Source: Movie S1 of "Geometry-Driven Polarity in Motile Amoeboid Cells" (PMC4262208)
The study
The authors film cells of the social amoeba Dictyostelium discoideum inside narrow microfluidic channels (PDMS sealed to a glass coverslip) to learn how confinement affects the way they move. Cells were starved in phosphate buffer for about three hours, then left about 30 min in the device to attach. No chemoattractant gradient is imposed; a gentle flow of buffer supplies fresh medium and oxygen.

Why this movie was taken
It is part of the basic description of cell movement in the channels. It is a single-panel bright-field recording with no fluorescent marker; the cells are probably wild-type AX2 (strain not stated for this movie). The channels run horizontally and are 10 µm wide and 20 µm high in the main experiments; the two narrow strips are presumably the channels, with PDMS between them. The printed clock runs from 0 to 119 min; the methods give one bright-field image per 10 s, but only about half the frames in the file are distinct. No scale bar. Image focus or contrast differs between the first and last frames.

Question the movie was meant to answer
How do individual cells move along the channels over time, and what are their shape and their contact with the side walls?

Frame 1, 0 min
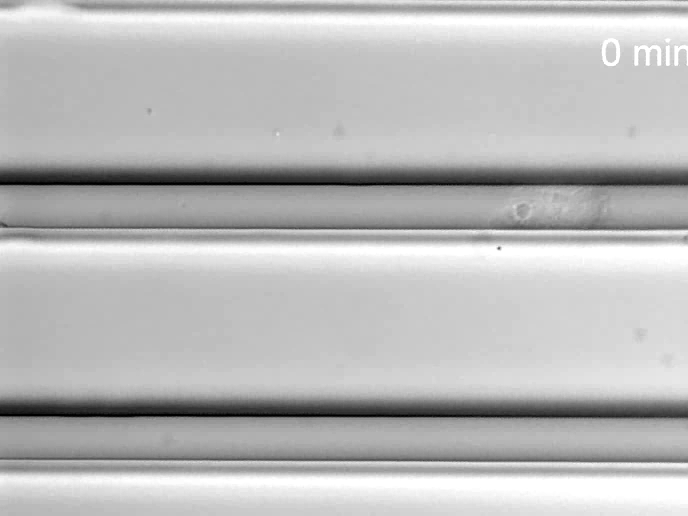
A single starved Dictyostelium amoeba occupies one of the two channels, and the other holds no obvious cell. The amoeba nearly fills the width between the side walls and stretches along the axis for roughly twice that width, about 20 µm if the channel is the stated 10 µm wide. It therefore probably touches both walls, though bright-field cannot show adhesion or how much of the 20 µm height it fills.

From other work, these cells crawl by polymerising branched actin at the front, while myosin II contracts the cortex at the rear and sides, and adhesion to the surface provides traction. Three hours of starvation starts the developmental programme that makes them more motile and polarised, and they begin to secrete and sense cAMP. Here no gradient is imposed, so any direction must come from the cell's own polarity and the walls, with the gentle buffer flow as a possible bias. The channel reduces the choice to forward, back or pause.

The cytoplasm looks granular, and a round, ring-edged body about 3–4 µm across lies at one end, possibly a contractile vacuole, less likely the nucleus. If it is a vacuole, that end may be the rear, because contractile vacuoles gather there in migrating cells (PMC9344532), but one still frame cannot establish polarity or movement.

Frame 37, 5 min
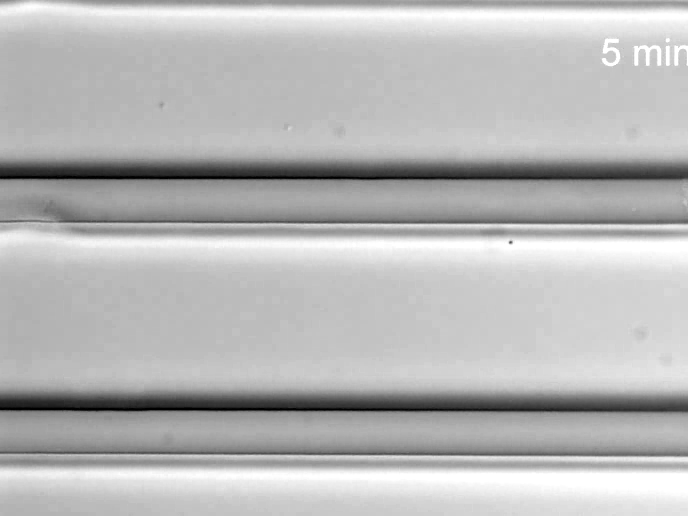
The amoeba has a persistent front and rear and crawls one way along the channel without reversing. Taking the width as 10 µm, its rear advances about 40 µm in just under 6 min, about 7 µm/min. Some 8–10 µm of that comes in one snap of the rear within the first 20 s, after which it travels at a steady 6 µm/min until only its tail remains in view. The leading edge spans the channel, and the snap briefly shortens the body, probably through myosin II contraction and sudden release of rear attachments while actin-driven extension continues ahead. The ring-edged body stays at the trailing end, shrinks between about 20 and 40 s, refills from about 2 min, and collapses again within 20 s just after 4 min. This cycling strongly supports a contractile vacuole, which expels water taken up osmotically in dilute buffer, and confirms that end as the rear.

A second cell apparently enters the same channel from behind, hugging one side wall and advancing more slowly, roughly 2–3 µm/min. Its shared direction could reflect flow, cAMP released by the first cell, or chance; this interval cannot separate them.

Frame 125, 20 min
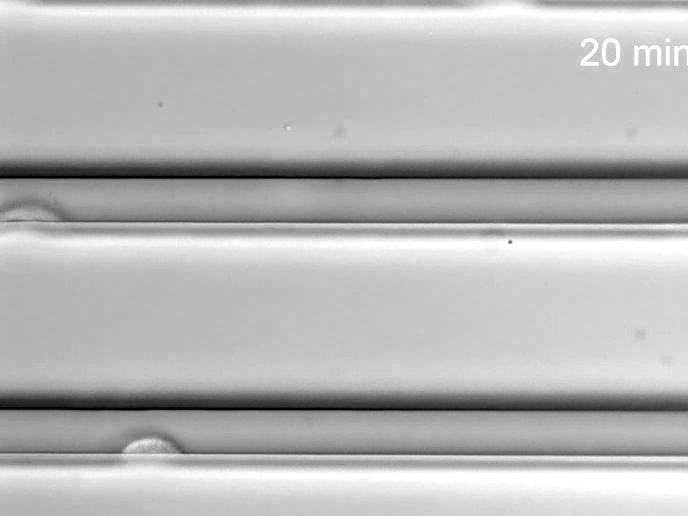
Amoebae here can crawl on a single side wall without bridging the channel. A cell enters the second channel by about 15 min and moves steadily along it at roughly 6 µm/min. It is a low dome about 14 µm long that spans less than half the width, so traction on one wall, with probable help from the floor or ceiling, is evidently enough. At 17 min its front thins into a flat, tapered protrusion along the wall, probably driven by actin polymerisation. By 20 min the cell is shorter and rounder, consistent with myosin-assisted retraction of the rear.

In the first channel, the second cell's front falls back toward the field edge by about 10 min, and a wall-hugging cell, probably the same one, reappears by 17–20 min. In between, an out-of-focus patch beside it moves about 13 µm forward at 3 µm/min, turns at about 13 min and goes back at the same pace, probably an amoeba on the floor or ceiling that reversed.

Farther along, a second blurred patch travels steadily the opposite way at 4–5 µm/min, and a bulge on the wall of a neighbouring channel does so at about 4 µm/min. Both are probably out-of-focus or mostly hidden amoebae, so flow does not dictate direction.

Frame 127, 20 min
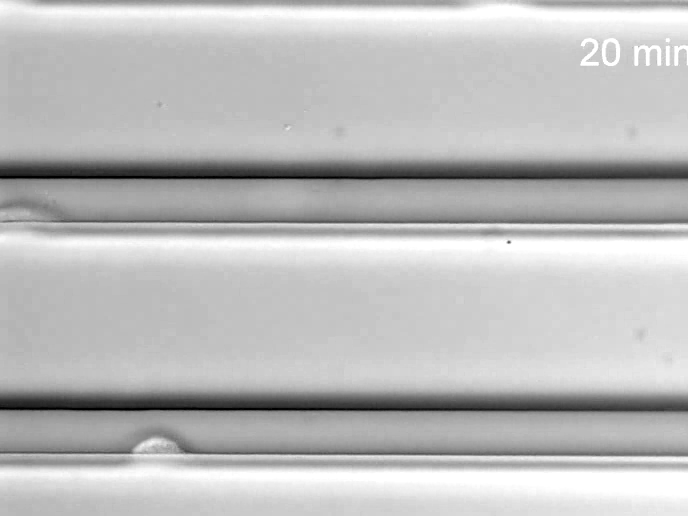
The wall-crawling amoeba in the second channel advances almost as a unit, its front and rear nearly in step. In this 20 s interval the rear moves about 2 µm along the wall and the front edge of the body 1–1.5 µm, so the dome shortens by less than 1 µm and stays about 14 µm long with its tapered foot. A slight lead of the rear would fit myosin II contraction and release of rear adhesions, but a change this small is close to what a focus shift could produce, so it does not establish a separate retraction phase. The foot still tapers ahead along the wall, so polarity is kept, and the cell still does not reach the opposite wall. Continuous gliding of this kind suggests that actin assembly ahead and detachment behind run together rather than taking turns.

In the first channel, the wall-hugging cell flattens and its bulk shifts back toward the field edge, while its thin front recedes only slightly. This may be a retracting protrusion or the start of a reversal; with its other end out of view, neither can be confirmed.

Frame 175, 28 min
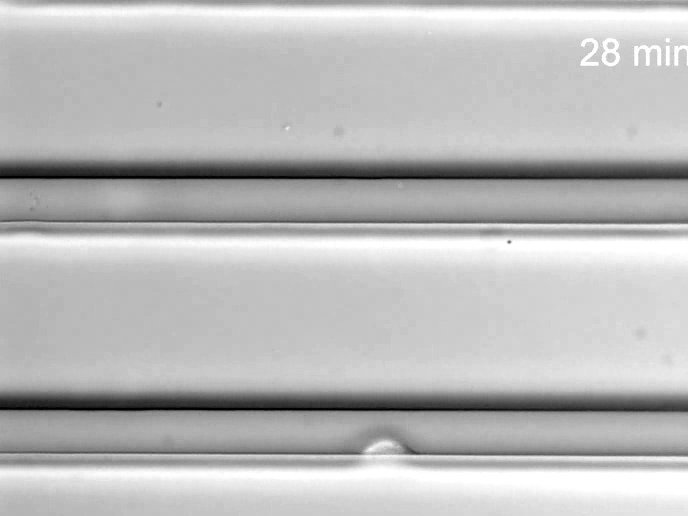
The wall-crawling amoeba in the second channel keeps its polarity for the whole interval, travelling about 50 µm without a visible reversal or long pause. It starts at about 7 µm/min and settles a little above 6 µm/min. A thin foot repeatedly tapers ahead, while the body remains a low dome, 12–15 µm long with its foot, that leaves the opposite wall free. Front extension and rear retraction are thus nearly balanced, probably through actin assembly ahead and myosin-assisted detachment behind. Length changes are only a couple of micrometres and spread over minutes, so they modulate this travel rather than halt it.

In the first channel, the cell holds its edge until about 23 min, then withdraws as a pointed tail and leaves view by 27 min. This favours reversal of the cell over a brief retraction, though its other end is never seen.

The blurred patch there also drifts backward, steadily at about 4–5 µm/min. That pace suggests an out-of-focus amoeba crawling on the floor or ceiling, and again argues against flow as the common guide.

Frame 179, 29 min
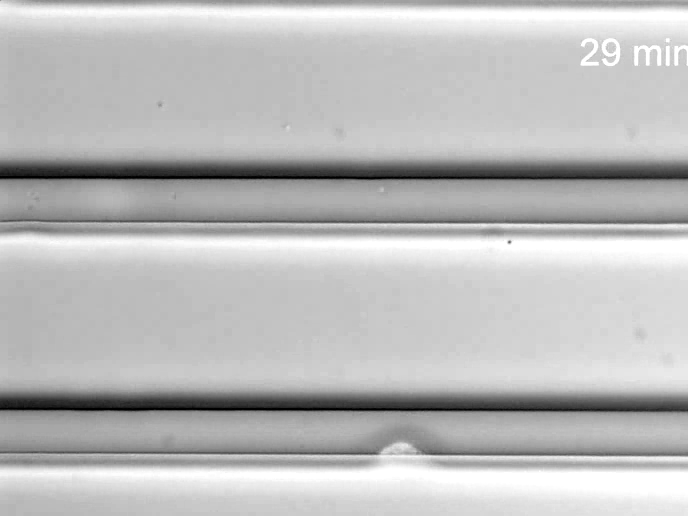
The wall-crawling amoeba in the second channel keeps gliding with front and rear almost matched. In about 40 s its rear slides roughly 4 µm along the wall and the front edge of the body about 3.5 µm, again close to 6 µm/min, so the body shortens by no more than about 0.5 µm. The tapered foot becomes indistinct at the end because focus shifts, so its retraction cannot be claimed. The cell keeps its direction and stays on one wall, as expected if actin-driven extension and rear detachment, probably myosin-assisted, remain coupled.

In the first channel, the blurred patch moves backward by about 3 µm. A small speck ahead of it shifts about 4 µm the same way, in irregular jumps. Loose debris in that channel therefore drifts slowly backward, which may be the weak buffer flow. The patch has kept a smooth 4–5 µm/min for many minutes, unlike the jerky speck, so an out-of-focus crawling amoeba remains the better reading, although drift could add to its travel. The dome in the other channel moves the opposite way.

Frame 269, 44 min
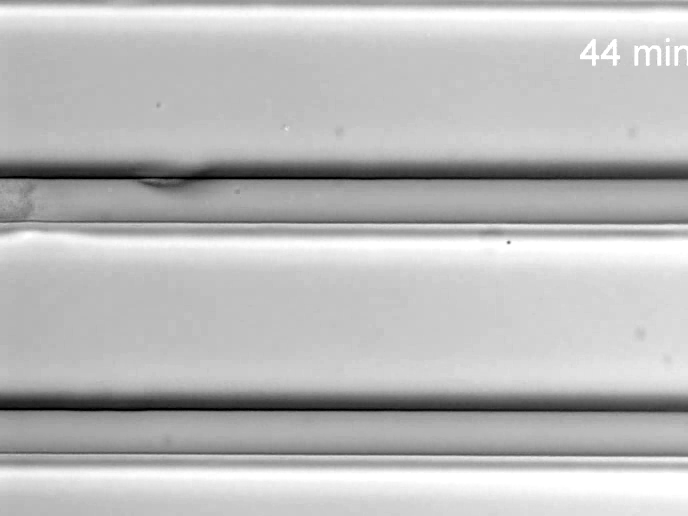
The wall-crawling amoeba in the second channel keeps its polarity until it leaves the field between 39 and 41 min. Its rear averages a little over 6 µm/min. It lengthens slightly, from about 13 to 15 µm by 35 min, and then shortens to about 13 µm, still on one wall, so small length changes continue within steady travel.

In the first channel, the blurred patch moves back until about 34 min, and one then advances from the same place by about 17–20 µm in 5 min. A free speck close by shows little net displacement over those minutes, so drift cannot carry the patch forward. An out-of-focus amoeba that reversed is likely, although a second cell setting out from the field edge could look the same. At 41–44 min the patch gives way to a flattened cell on the opposite wall just ahead, which moves on slowly and is probably the same body coming into focus. Reversal without an imposed gradient would mean that a new actin-rich front replaced the old one.

By 43–44 min a granular cell enters behind it, filling the channel between both walls. Wall-bridging and single-wall modes thus coexist in one channel; cAMP attraction is possible but untested.

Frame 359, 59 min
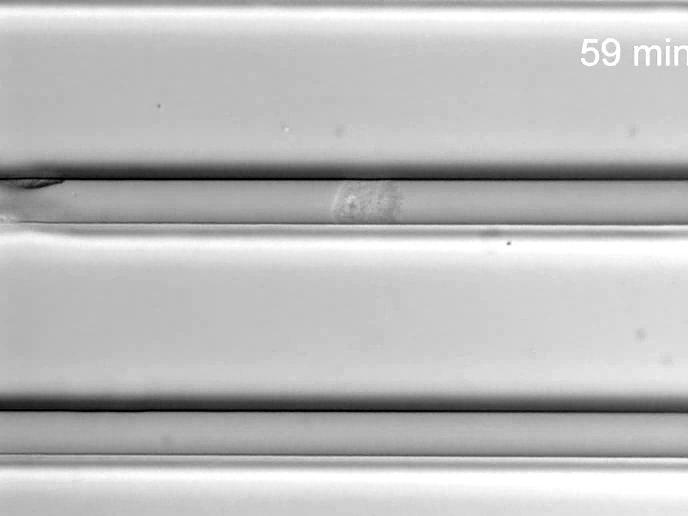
The wall-bridging amoeba keeps its polarity and squeezes past slower wall-hugging cells that then turn back. Its front advances about 84 µm in 15 min, close to 5.5 µm/min, and its body is usually about 15 µm long across both walls. At 52–53 min its rear is drawn into a tail of about 12 µm along the wall beside a wall-hugging dome, then snaps forward within about 20 s. The tail was evidently held by adhesion to that cell or to the wall. The speed resembles that of the earlier single-wall cell, so bridging gives no obvious gain here.

The cell on the opposite wall edges forward until the bridging cell reaches it at about 48–49 min. Its thin front then collapses by 9–10 µm in about 20 s, and it retreats at about 3 µm/min. This timing makes contact a likely trigger, though spontaneous repolarisation is possible.

On the other wall, one dome stretches to about 30 µm, thins in the middle and becomes two domes by 51 min. Starving cells are expected to stop dividing (PMC4404348), so two overlapping cells sliding apart is a good alternative to division; without a nuclear marker neither is shown. These domes also recede from about 54 min.

Opposite travel in one channel argues against flow or a shared cAMP cue dictating direction.

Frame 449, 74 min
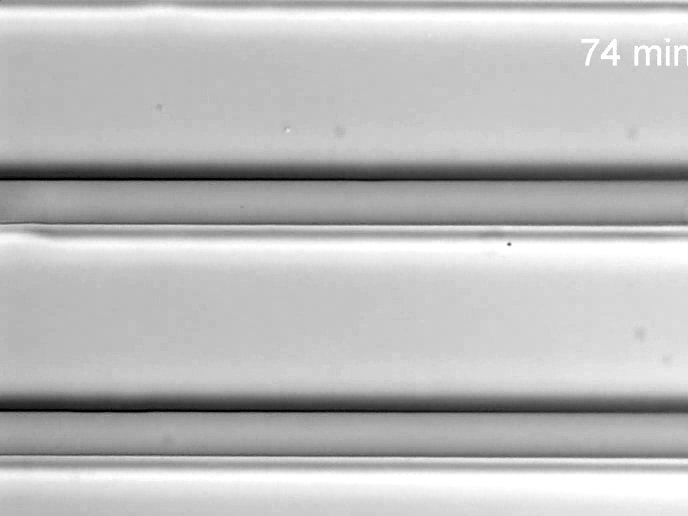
The wall-bridging amoeba keeps one polarity until it leaves the field at about 74 min. Its rear advances steadily at 5–5.7 µm/min, while the cell stays 14–16 µm long. Front extension and rear retraction therefore run almost continuously, and actin assembly ahead and myosin-assisted detachment behind probably stay closely matched. The rear narrows at times and trails as a point along one wall at 71–72 min, then squares off within 20–40 s, suggesting that contacts with the two walls release unequally.

A round body in the rear half swells and abruptly disappears several times, at about 62, 66, 68 and 71 min, when its largest form vanishes within 20 s. Repeated filling and sudden emptying every few minutes supports a contractile vacuole, held toward the rear as in the first cell. Such vacuoles in other work also release cAMP from the rear of migrating cells (PMC9344532), but nothing here reports it.

Behind it, the wall-hugging cells complete their withdrawal at about 4 µm/min and are gone by about 62 min, so opposite travel continued after they had separated. Faint out-of-focus patches then move a short way in and out near the field edge at about 65–72 min, and shading with a growing wall bulge there at 74 min may mark a cell arriving.

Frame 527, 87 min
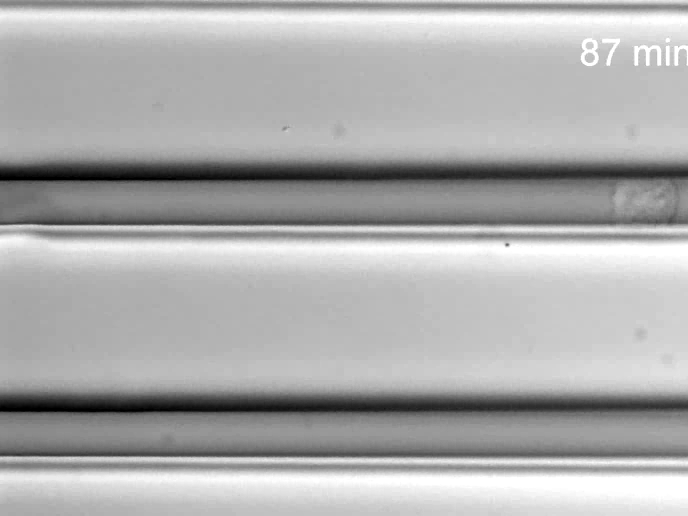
A wall-bridging amoeba enters from the far end at 85 min and crawls against the direction taken by the earlier bridging cell. Its front gains about 12 µm by 87 min, roughly 5–6 µm/min. It is granular, about 14–15 µm long and spans both walls, so the same speed and shape occur in the opposite direction, which argues against flow setting direction for bridging cells too. It could be the earlier cell returning after repolarising out of view, since that one left by this end 10–11 min before, but a different cell is equally possible.

At the other end, the shading I suspected at 74 min proves to be a cell on one wall. It edges forward until about 81 min, reaching some 23 µm into view, then retreats at about 3 µm/min. It reverses before the bridging cell appears and more than 100 µm from it, so contact with that cell is not the trigger. This favours spontaneous front–rear switching, probably a new actin-rich front replacing the old, though contact with an unseen cell or secreted cAMP remains possible. From about 86 min its shading leaves the wall and spreads across the middle of the channel, so the cell is probably changing its attachment.

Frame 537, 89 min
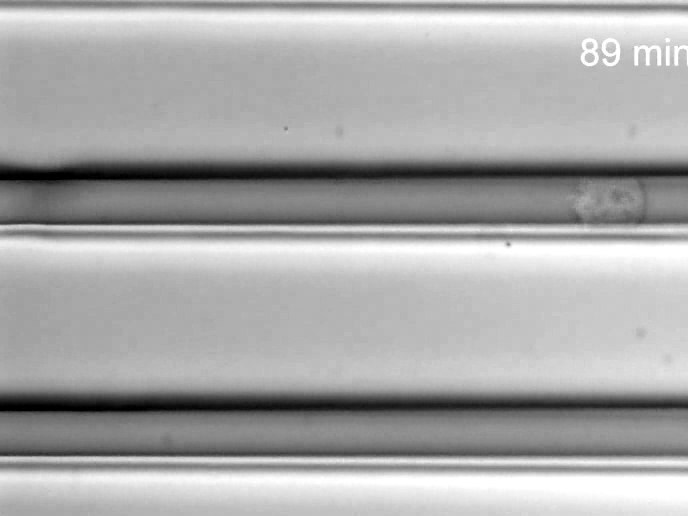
The bridging amoeba keeps its polarity and crawls on against the direction of the earlier bridging cell. Its front gains about 9 µm and its rear 7–8 µm in roughly 2 min, so it lengthens slightly, from about 14 to 16 µm, while still filling the width between both walls. Front extension modestly outpaces rear retraction. The leading edge is irregular with small projections, whereas the rear is smooth and rounded, consistent with actin-driven protrusion ahead and a contractile, probably myosin-rich cortex behind. A dark round body in its rear half, probably a contractile vacuole, is visible for most of this interval and is largest at the end.

At the other end of the channel, the shading that had left the first wall spans the width and gathers as a bulge on the opposite wall by about 88 min. It hardly changes position along the channel while it crosses, then begins to move toward the bridging cell. This continuity favours the retreating amoeba having crossed between walls and repolarised, although defocus leaves a second cell possible. A cell can therefore change which wall it uses, probably by passing over the floor or ceiling. The two cells remain over 100 µm apart, so contact between them has no role yet.

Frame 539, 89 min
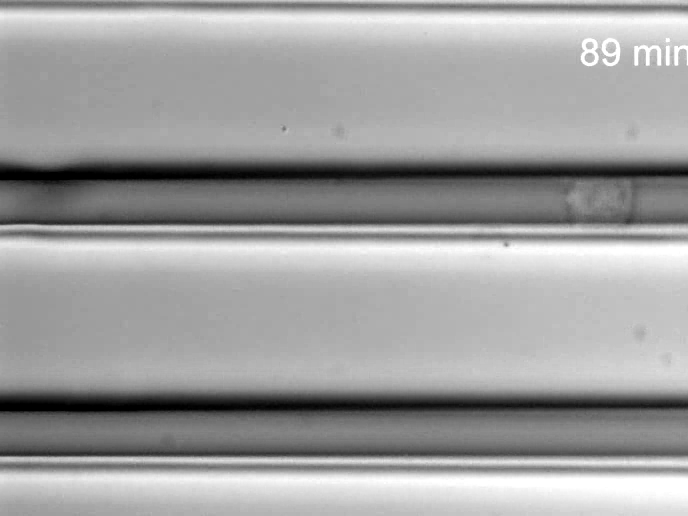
The bridging amoeba takes back the slight lengthening of the last interval as its rear catches up. In about 20 s its rear advances roughly 2.3 µm while its front gains only about 1 µm, so the cell shortens from about 16 to 15 µm and still spans both walls. The small projections at the front give way to a blunter edge, while the rear changes from rounded to nearly straight across the channel. Protrusion has probably slowed while myosin II contraction and detachment pull the rear in, although elastic recoil of the cortex could contribute. The dark round body in the rear half becomes indistinct; after its growth in the last interval, emptying of a contractile vacuole is a good possibility, but refocusing or internal movement could explain it.

At the other end, the shading and wall bulge move roughly 2 µm toward the bridging cell, supporting an out-of-focus advancing amoeba. Over 100 µm still separates them.

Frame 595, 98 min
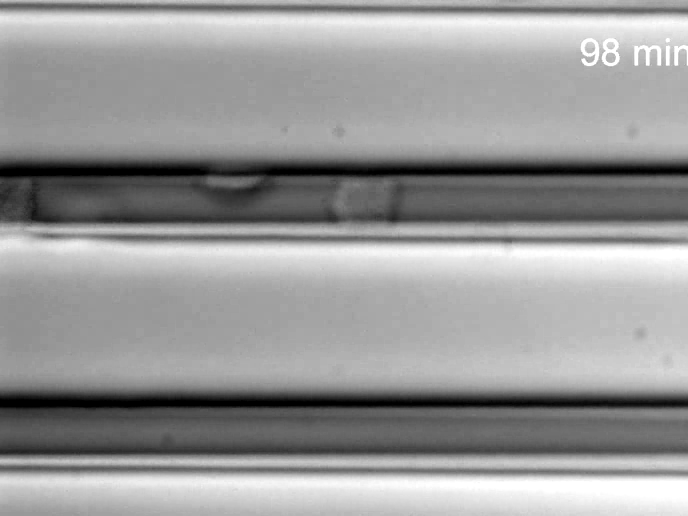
Two amoebae in different contact modes are converging in one channel, and neither gives up its polarity. The bridging cell's front advances about 53 µm in 9 min, near 6 µm/min without a pause, and the cell stays about 15 µm long across both walls, so actin-driven extension and myosin-assisted rear retraction remain matched.

Opposite it, the shading comes into focus by 92 min as a low dome on one wall, confirming the suspected amoeba. It covers roughly 40 µm at about 4–5 µm/min. It looks about 20 µm long at 92 min and 11–12 µm by 94–95 min, consistent with rear retraction, though refocusing contributes. Only about 14 µm separates the two leading edges at 98 min, and neither has turned, so any secreted signal has not visibly repelled them.

A third, granular cell spanning the channel enters behind the dome at 95 min with a thin projection ahead, probably a filopodium, but gains only about 1–2 µm/min. A wall bulge and blurred patch ahead of it may be its out-of-focus front or another cell.

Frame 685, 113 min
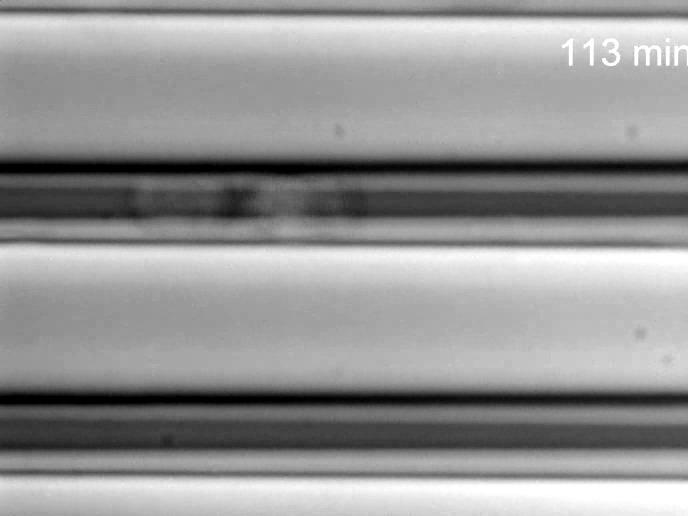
The converging amoebae do not simply stop at contact: they slide partly past each other and then become stuck. By 101 min they overlap. The bridging cell's front continues for about 20 µm beyond first contact at its usual 5 µm/min, while the other end of the pair is stretched the opposite way, until their shared outline reaches about 28 µm at 104–105 min. Both ends then draw back, and the pair shortens to about 15–18 µm by 108 min, with the boundary between the cells lost. Unlike the pair at 49 min, these cells do not visibly separate.

Recoil after stretching suggests that cell–cell adhesion holds them. DdCAD-1 and contact site A mediate early adhesion, and AX2 cells clump by 6 h of starvation (PMC3316131); these are past five hours. Jamming is an alternative.

The third cell bridges the channel and extends to about 23 µm by 103 min, with a dark round body near its rear that vanishes by 104–105 min, probably a contractile vacuole emptying. At 105–106 min it flattens into a dome on one wall, then bridges again by 106–107 min, so one cell can switch contact mode within a minute or two. Its front falls back about 5 µm, then advances at nearly 5 µm/min and reaches the pair at about 112 min. cAMP attraction is possible, though chance remains. The cluster's far edge shifts about 10 µm outward at the end, but defocus leaves renewed movement uncertain.

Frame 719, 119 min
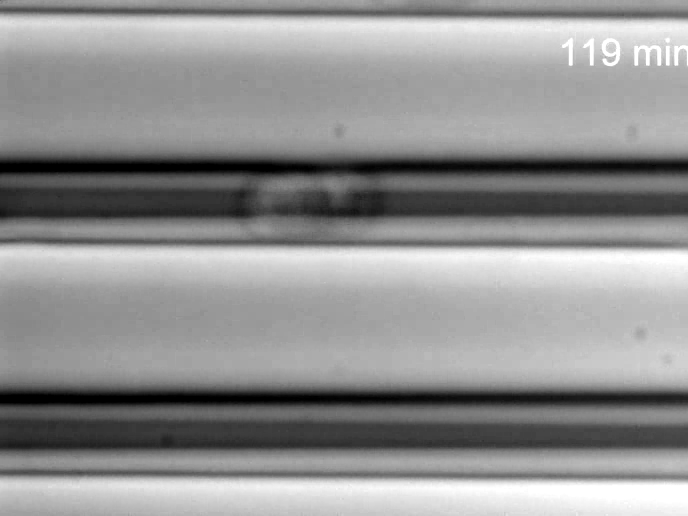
The three-cell cluster becomes more compact instead of separating, as the third amoeba presses into the stalled pair. The cluster's trailing end, formed by this cell, barely moves until 115 min, then advances 20 µm or slightly more in the last 4 min, near 6 µm/min, the usual crawling speed here. The far edge stays within 1–2 µm until 118 min and gains only about 2–3 µm at the end, so the outward shift I noted at 113 min did not become sustained migration.

The cluster shortens from about 46 to about 28–30 µm. The boundary between the third cell and the pair is distinct until 115 min, gives way to overlapping outlines by 117 min, and shows again briefly at 118 min, so the cells overlap without losing their identity. They are therefore probably stacking within the 20 µm height, though compression or a cell out of focus could contribute.

Continued contact favours cell–cell adhesion, with the third cell's actin-driven front and myosin-assisted rear retraction closing the gap. Simple jamming behind the stalled pair remains possible, and without a cAMP reporter this cannot be called signalled aggregation.

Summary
Starved Dictyostelium amoebae crawl through the channels by extending a front and retracting a rear. From other work, actin assembly drives the front, and myosin II helps pull in the rear; neither is labelled here. A cell nearly filling one channel leaves by about 6 min, with a probable contractile vacuole filling and emptying at its rear. From 15 to about 40 min, a dome-shaped cell glides along one wall of the second channel, front and rear nearly in step. From 43 to about 74 min, a cell spanning both walls crosses the first channel. As it squeezes past wall-hugging cells, one retracts its front and all later withdraw, a stretched dome becomes two, and its own rear is briefly held as a tail. From 85 min, another bridging cell travels the opposite way, so flow does not dictate direction. It meets an oncoming wall-crawling cell by 101 min. They slide partly past each other, stretch to about 28 µm, draw back and stall. A third cell arrives at about 112 min, and the cluster compacts to about 28–30 µm by 119 min, probably held by cell–cell adhesion, although jamming remains possible.

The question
The movie answers this partly. Individual cells can travel persistently in either direction, at roughly 5–7 µm/min if the channel is 10 µm wide, while others pause or reverse. Two contact modes are clear. Cells spanning both side walls are about 14–20 µm long (0, 59 and 89 min), and low domes on one wall are mostly about 12–15 µm long (28 min). The modes are not fixed: one cell flattens onto a wall and bridges again at 105–107 min, and another probably crosses between walls at 86–88 min. The bridging cells that cross the field do not reverse, whereas several wall-hugging or out-of-focus cells do; yet the dome in the second channel was just as persistent, and in another recording of the study a bridging cell stays in place for about an hour. Bridging alone therefore does not set persistence. Bright-field shows apparent contact but not adhesion, forces, or contact with floor and ceiling. Few cells, uncertain identities after they leave view, and the defocused ending (119 min) prevent a population estimate.

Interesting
1. Single-wall and bridging cells move at similar speeds, near 6 µm/min. Traction on a second wall may not limit speed. Confidence is moderate, from very few cells. Test: measure many cells in channels of several widths, with adhesion imaging and *talA*-null cells.

2. Some cells reverse without an imposed gradient. One turns (about 81 min) over 100 µm from the approaching bridging cell, which suggests spontaneous replacement of the front; another collapses its front within about 20 s as the bridging cell overlaps it (about 49 min), which suggests contact. Confidence is high for the reversals and low to moderate for their causes, because unseen cells or cAMP could act. Test: image LifeAct and myosin II–GFP in isolated and colliding cells, with and without phosphodiesterase to remove cAMP.

3. Opposing cells overlap, stretch, draw back and stall, and a third joins (101–119 min), whereas cells overlapping at 49 min separate, leaving only a brief tail at 52–53 min. Adhesion may strengthen with development. Confidence is high for the stall and low for the cause. Test: compare encounters at different starvation times, using adhesion mutants and a cAMP reporter.

